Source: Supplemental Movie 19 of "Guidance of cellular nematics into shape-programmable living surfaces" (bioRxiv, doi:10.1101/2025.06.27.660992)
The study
The authors grow NIH-3T3 mouse fibroblasts on fibronectin micropatterns with fine non-adhesive lines that set which way the elongated cells align. Each pattern places topological defects, points where the alignment is locally lost, at chosen positions. They then release the sheets from the substrate and compare layouts.

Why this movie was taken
It is one of several two-defect layouts on an elliptical pattern. Here the axis joining the two defects is at 90° to the long axis of the ellipse. Collagenase digests the extracellular matrix to detach the sheet. Related experiments first add Blebbistatin, which lowers cell contractility, to prevent fracture; the caption does not say whether this one did. Single-panel phase contrast, greyscale, no fluorescent marker. The printed clock runs from 0 to 6 min over 20 frames; what event 0 min marks is not stated for this movie. Scale bar 250 µm.

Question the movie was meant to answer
What, if anything, happens to the sheet's outline, shape and cell alignment during detachment when the defects are placed this way?

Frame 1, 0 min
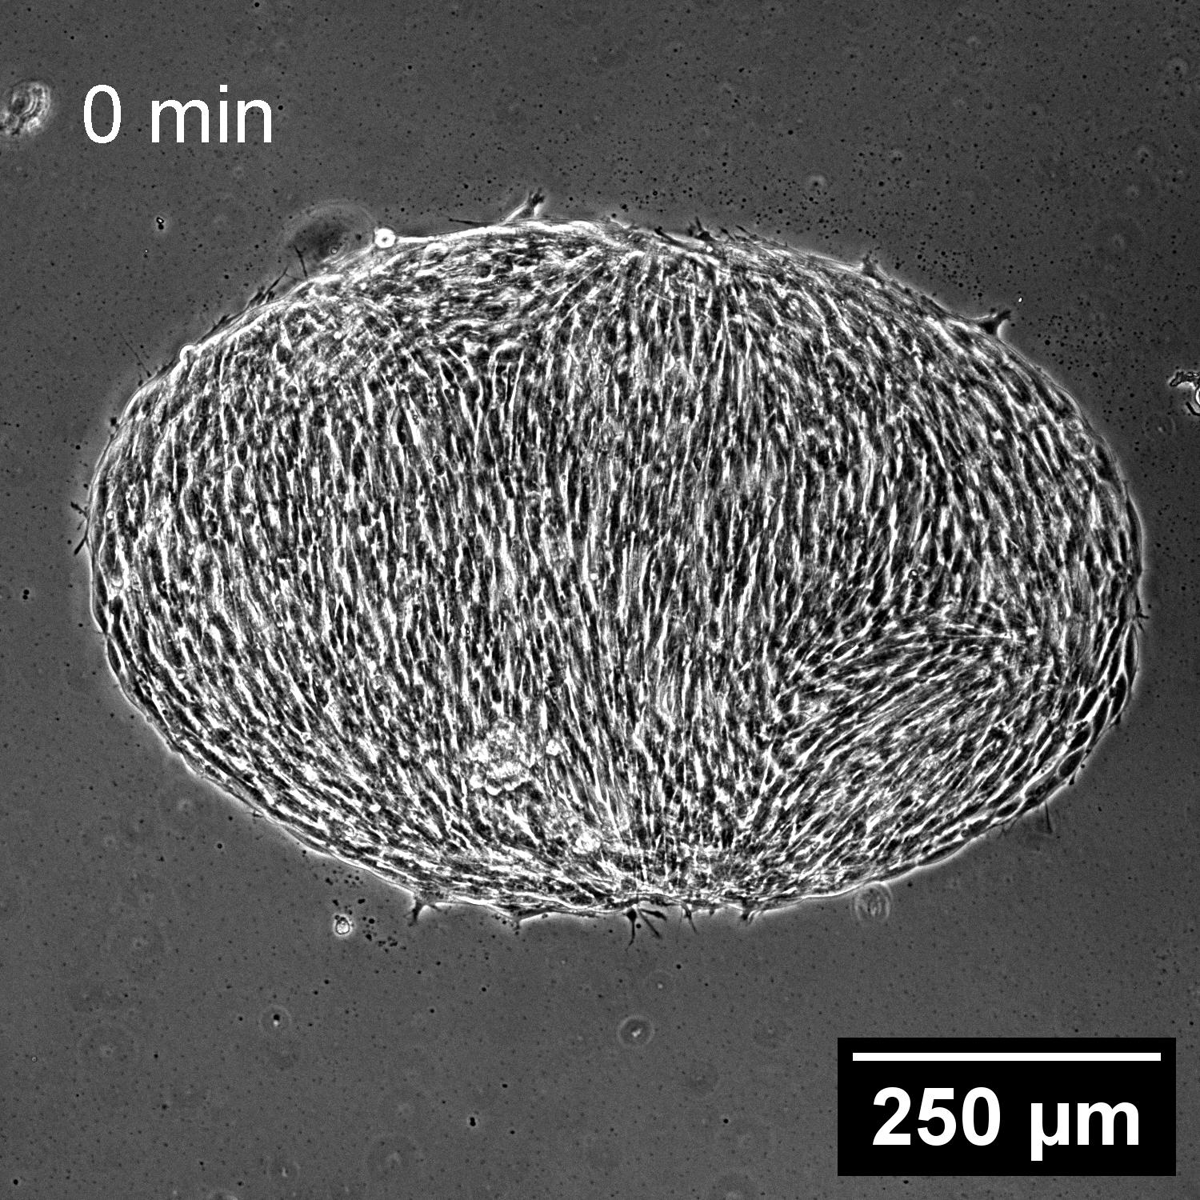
This is a confluent sheet of NIH-3T3 fibroblasts, about 850 by 565 µm. Each cell is a contractile spindle whose actomyosin bundles typically run along its long axis and pull on fibronectin through integrin adhesions. Neighbours align, so the sheet behaves as an active nematic whose tension should be greatest along the local cell direction. While the matrix holds, the substrate balances that pull. Once collagenase digests it, the load must pass between cells, and the pattern of alignment could decide whether the sheet shrinks, bends or tears, perhaps starting at defects, where orientations conflict.

For now the sheet is still spread and mechanically held. It fills the ellipse without gaps, its outline is smooth, and short spiky processes at the rim probably mark remaining attachments. Cells across the middle run along the short axis and fan together near its two ends, fitting the two intended defects, while cells along the flanks curve with the boundary. The order is imperfect: a patch at the upper left runs nearly along the long axis, and one at the lower right lies obliquely, so extra misaligned boundaries exist. A small clump of rounded cells near the lower margin is probably dying or loosely attached. Whether collagenase or Blebbistatin is already acting cannot be told from this frame.

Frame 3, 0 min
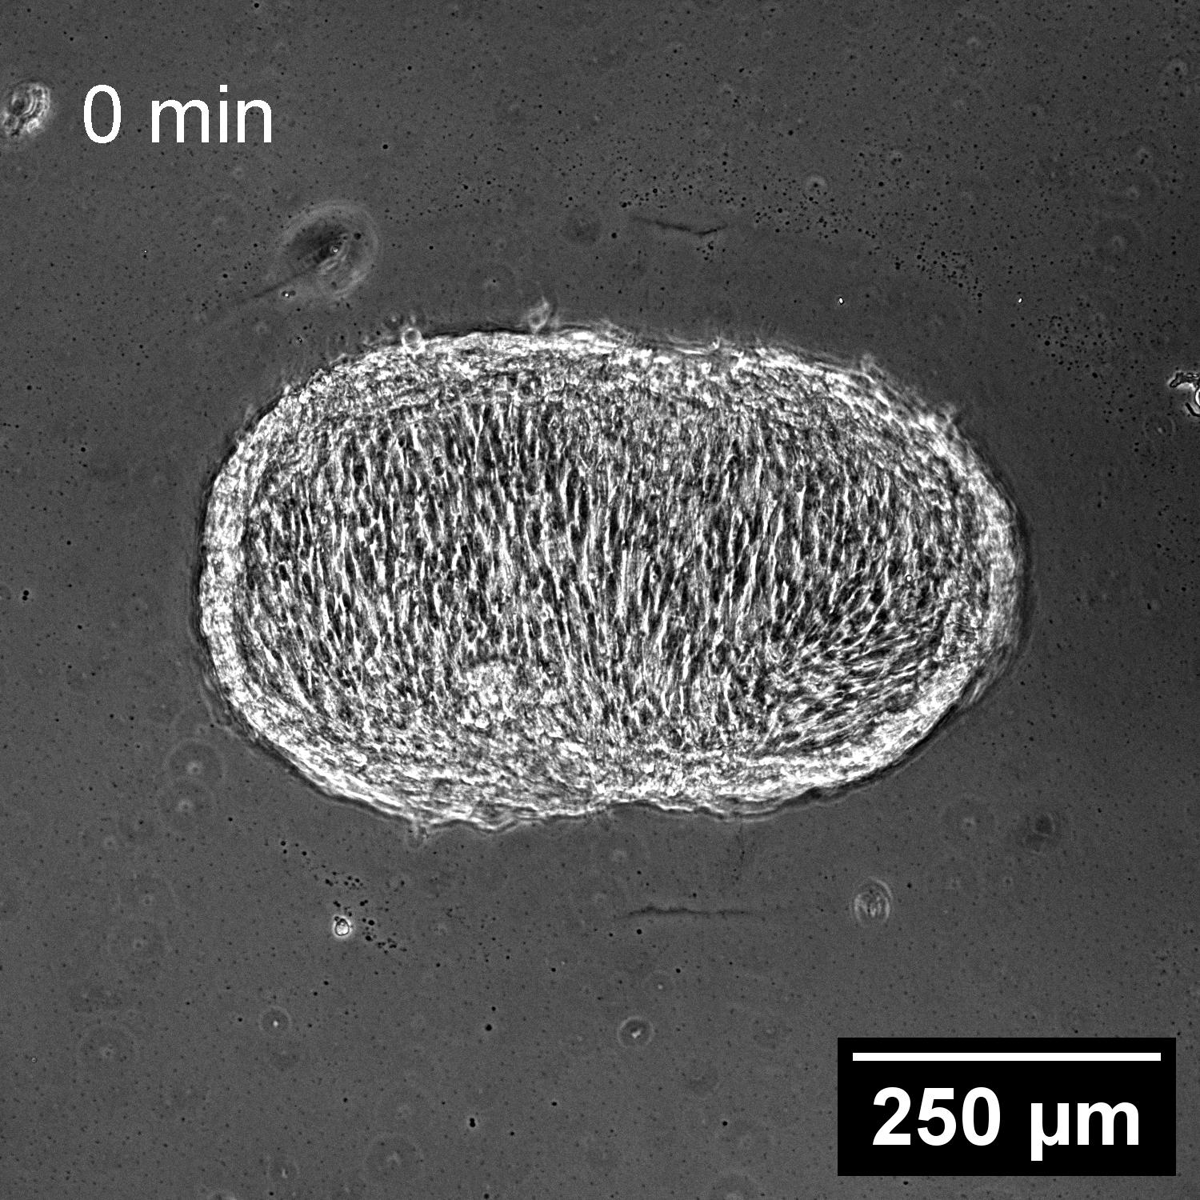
The sheet has lost its hold on the substrate and is contracting as one piece, so collagenase is now evidently at work. With no anchorage to balance it, stored tension shortens the sheet to about 675 by 405 µm while the clock still reads 0 min. The short axis loses about 28% and the long axis about 21%. Greater shortening along the short axis fits tension being strongest along the central cells, which keep that orientation; other detached NIH-3T3 sheets also shrink in both directions but most along the cells [PMC13274700]. The speed does not show whether Blebbistatin was added: related sheets still shrink when Rho-kinase or actin remodelling is blocked [PMC13274700], so passive elastic recoil and ongoing myosin pull cannot be separated here.

The rim lifts out of focus first, then becomes a thick bright band, probably the freed edge curling or piling up. Notches form where the cells fan together, shallow at the upper margin and sharper at the lower, perhaps because converging cells pull these defect regions inward. Thin strands remaining at the old outline there may be shed matrix. No tear is visible, so cell-cell connections are carrying the load.

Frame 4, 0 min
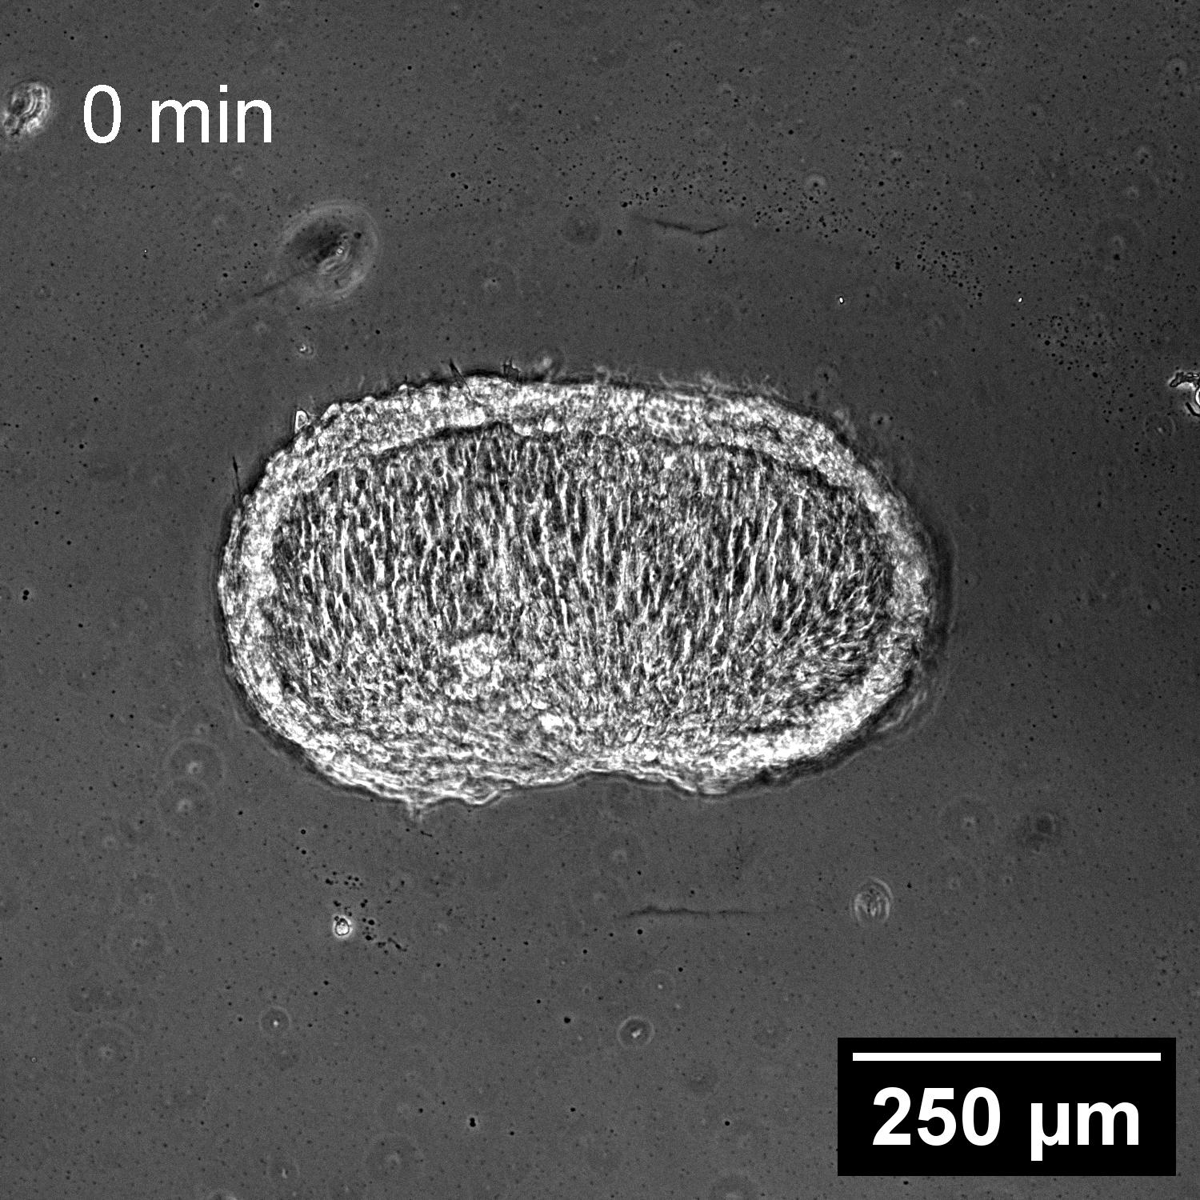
The sheet keeps contracting as a unit, but less anisotropically: it is now about 580 by 350 µm, losing roughly 14% along each axis, so the earlier bias toward the short axis shows mainly at the lower notch. There the width falls nearly 18% and the indentation deepens and broadens, whereas the shallow upper notch has largely flattened. The two defect regions therefore respond unequally, perhaps because of the imperfect alignment nearby.

The right and upper margins retreat furthest while the lower-left margin barely moves, suggesting residual attachment there, although drift of the freed sheet could contribute.

The rim now meets the interior at a sharp inner border, clearest along the upper flank, which favours curling or folding over simple piling-up. The in-plane pattern alone could drive this: cells along the flanks lie parallel to the edge, and their shortening would tighten the margin and lift it out of the plane. In other patterned 3T3 sheets, uneven alignment does produce curvature this way [PMC13274700]; unequal contractility across the sheet's thickness is another possibility. Central cells still run along the short axis but pack closer, and the oblique lower-right patch is squeezed against the rim. No tear appears, so cell-cell connections still hold.

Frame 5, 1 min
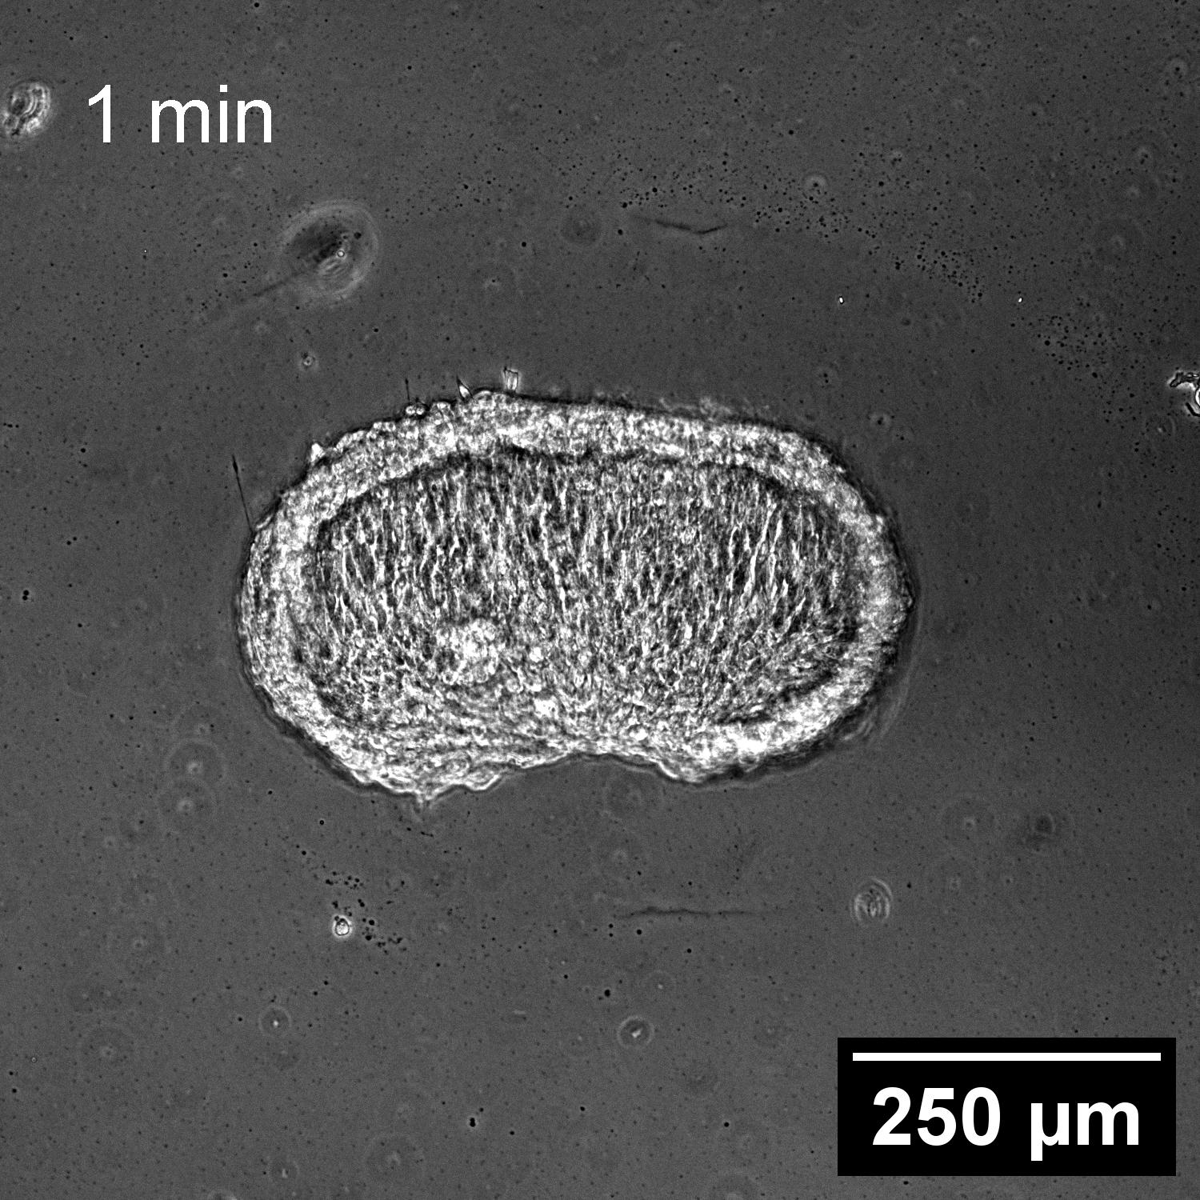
The sheet is still contracting as one piece but more slowly: it is now about 545 by 330 µm, down roughly 5% along each axis versus 14% before. Much of its stored tension has probably been released, with the remaining pull now working against increasingly compacted cells.

The cells are also losing their ordered look. Central streaks still point along the short axis, but they become shorter and more scattered, more than shrinking the aligned sheet would explain. In related 3T3 sheets actin alignment drops once the substrate no longer holds the cells stretched [PMC13274700], so the same relaxation is probably happening here.

The rim keeps turning inward. The bright band widens and the flat interior inside it shrinks faster than the outline, which strengthens the case for curling or folding. The lower defect region behaves differently: the sheet narrows there by about 11%, the notch deepens, and the rolled band is interrupted. Cells on the right lean toward the notch, so their converging pull may draw this edge inward, making the sheet bean-shaped.

The left end now retreats as much as the right, while the lower-left edge still lags. A thin thread at the upper left lengthens from a fixed outer end, suggesting a residual tether. No tear is visible.

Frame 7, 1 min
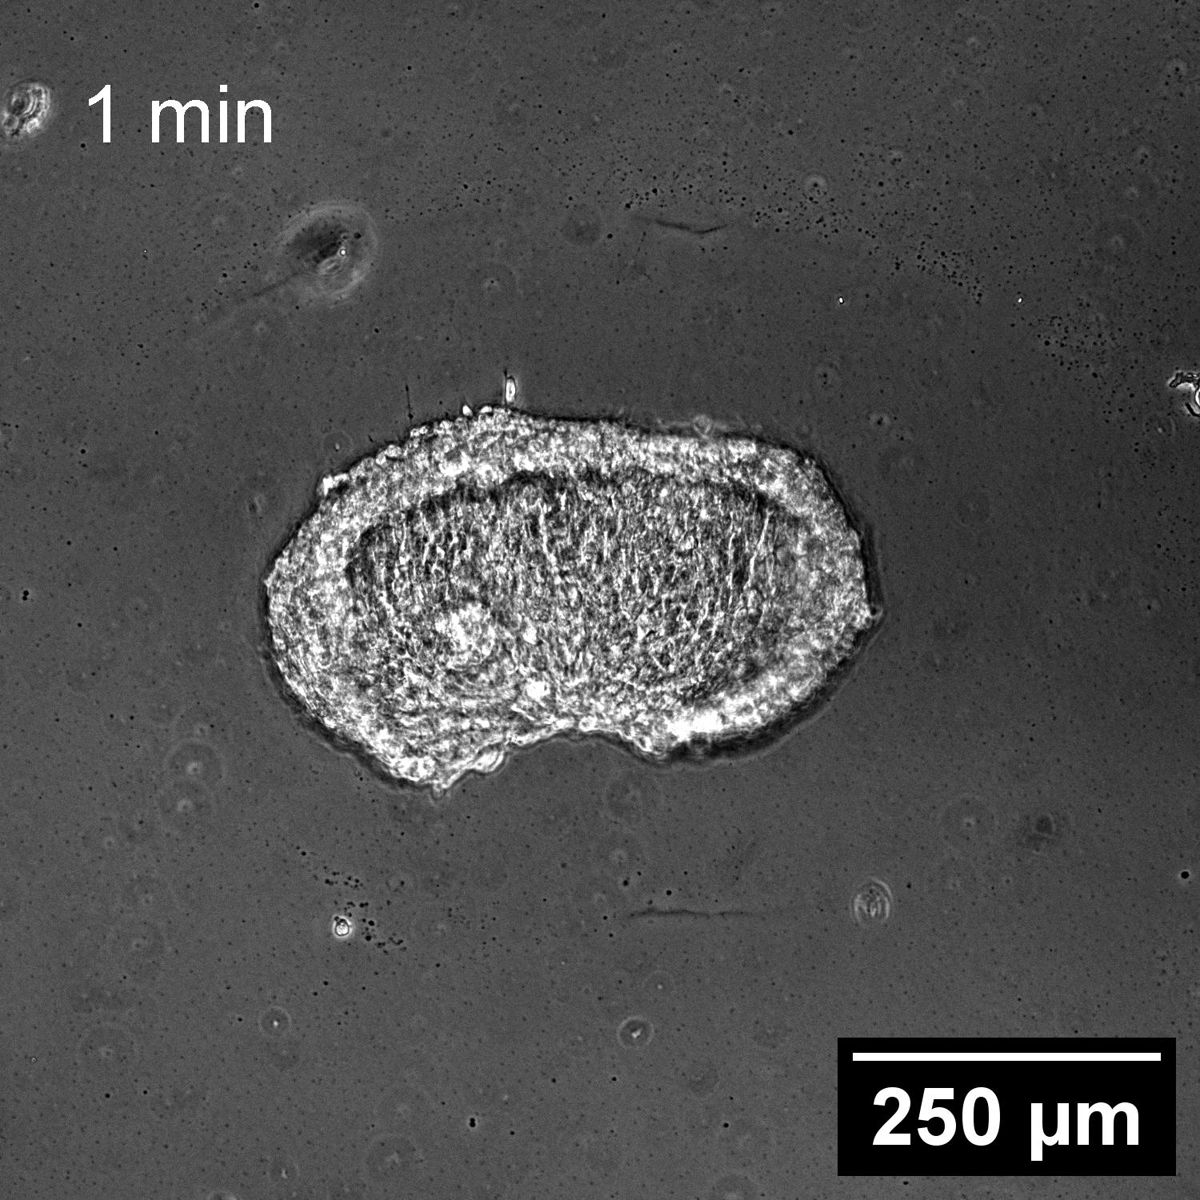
The rim is folding further inward while contraction continues. The sheet's projected size falls to about 495 by 310 µm, roughly 9% less along the long axis and 7% less along the short. The turned-in band broadens strongly at both ends and the flat interior shortens, so folding of the ends probably accounts for part of the lengthwise loss. Cells there lie roughly parallel to the rim, so this loss need not mean shortening along the cells.

Across the lower defect region the sheet narrows by about 11%, more than along either overall axis, so the short-axis bias persists between the defects while the lagging lower-left corner hides it in the outline. The notch sharpens but hardly deepens, and the upper edge stays nearly straight, strengthening the bean shape. Short-axis texture among the central cells weakens markedly: its mean direction holds, but the streaks are shorter and less coherent, through cell relaxation and compaction as well as some defocus.

The upper-left thread disappears, consistent with a tether letting go, and a small point at the right end may mark another. At the upper margin the sheet draws back from one spindle-shaped cell, whose outer process stays fixed to the substrate, leaving it stretched outside the rim. No tear is visible.

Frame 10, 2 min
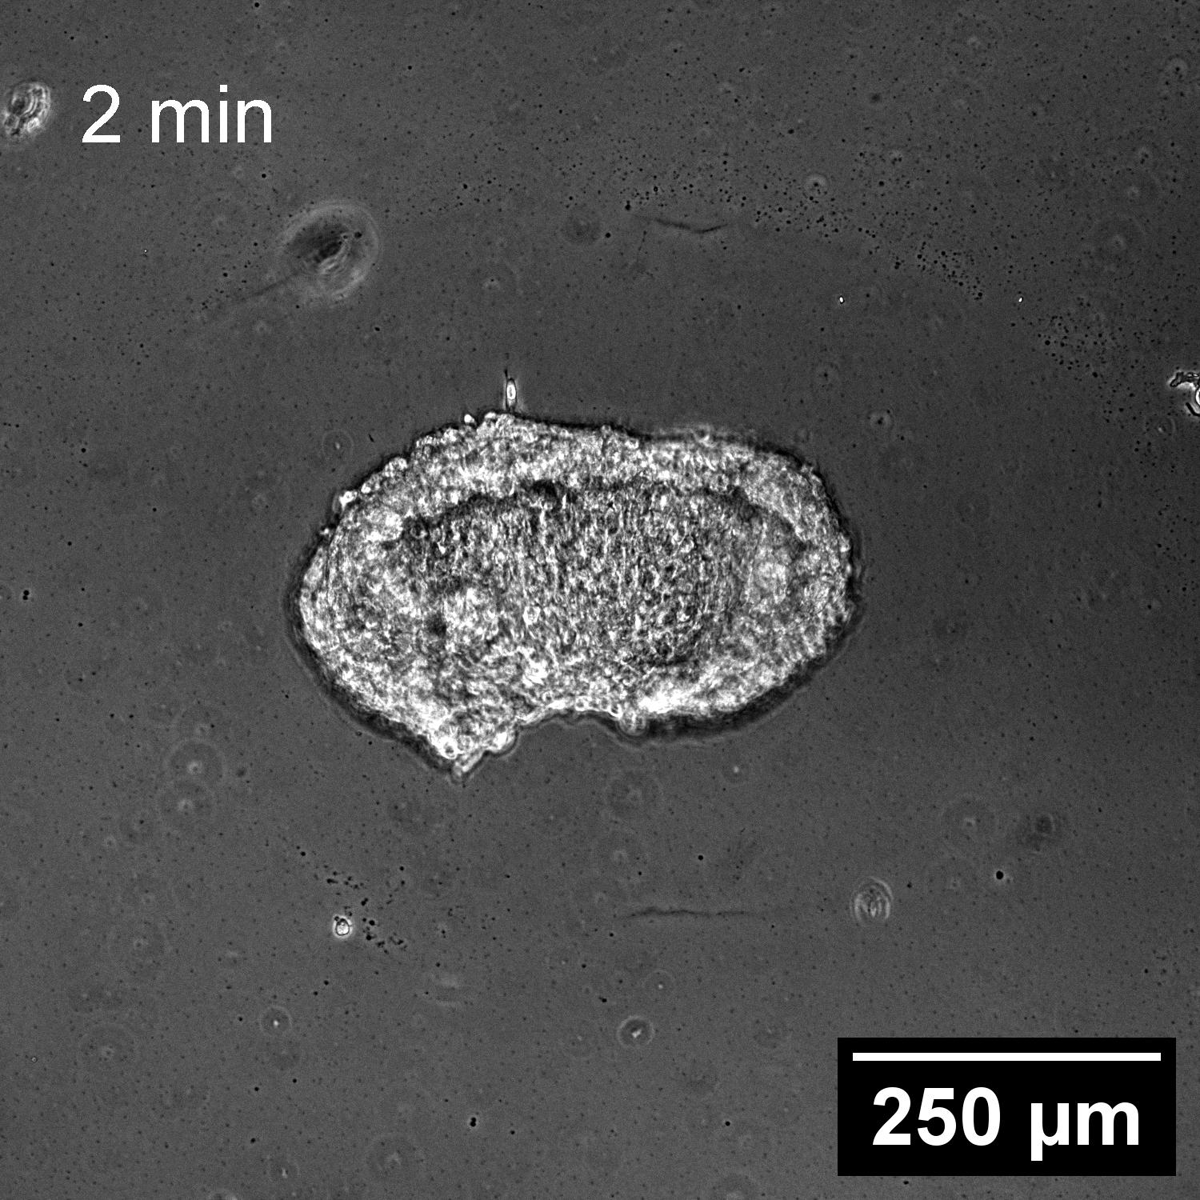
The sheet keeps contracting and folding inward, more slowly: it is now about 450 by 295 µm, down about 9% along the long axis and 5% along the short over roughly a minute. The ends still account for most of the loss. The distinct flat interior keeps shortening as turned-in tissue advances from both ends, so bending continues alongside the retreat of the outline. At the left end the inner border blurs, probably because folded layers now overlap.

The lower notch persists but barely deepens. The sheet narrows there by about 7%, so the strong local pull has probably eased or met resistance from compacted tissue. The lower-left corner now moves inward too but sharpens to a point, consistent with a weakening residual tether. Opposite the notch, the upper margin gains a slight dip, perhaps the other defect region yielding.

Central cells still run along the short axis, though their texture is granular. A small dark patch beside the clump could be a crease; no tear is evident.

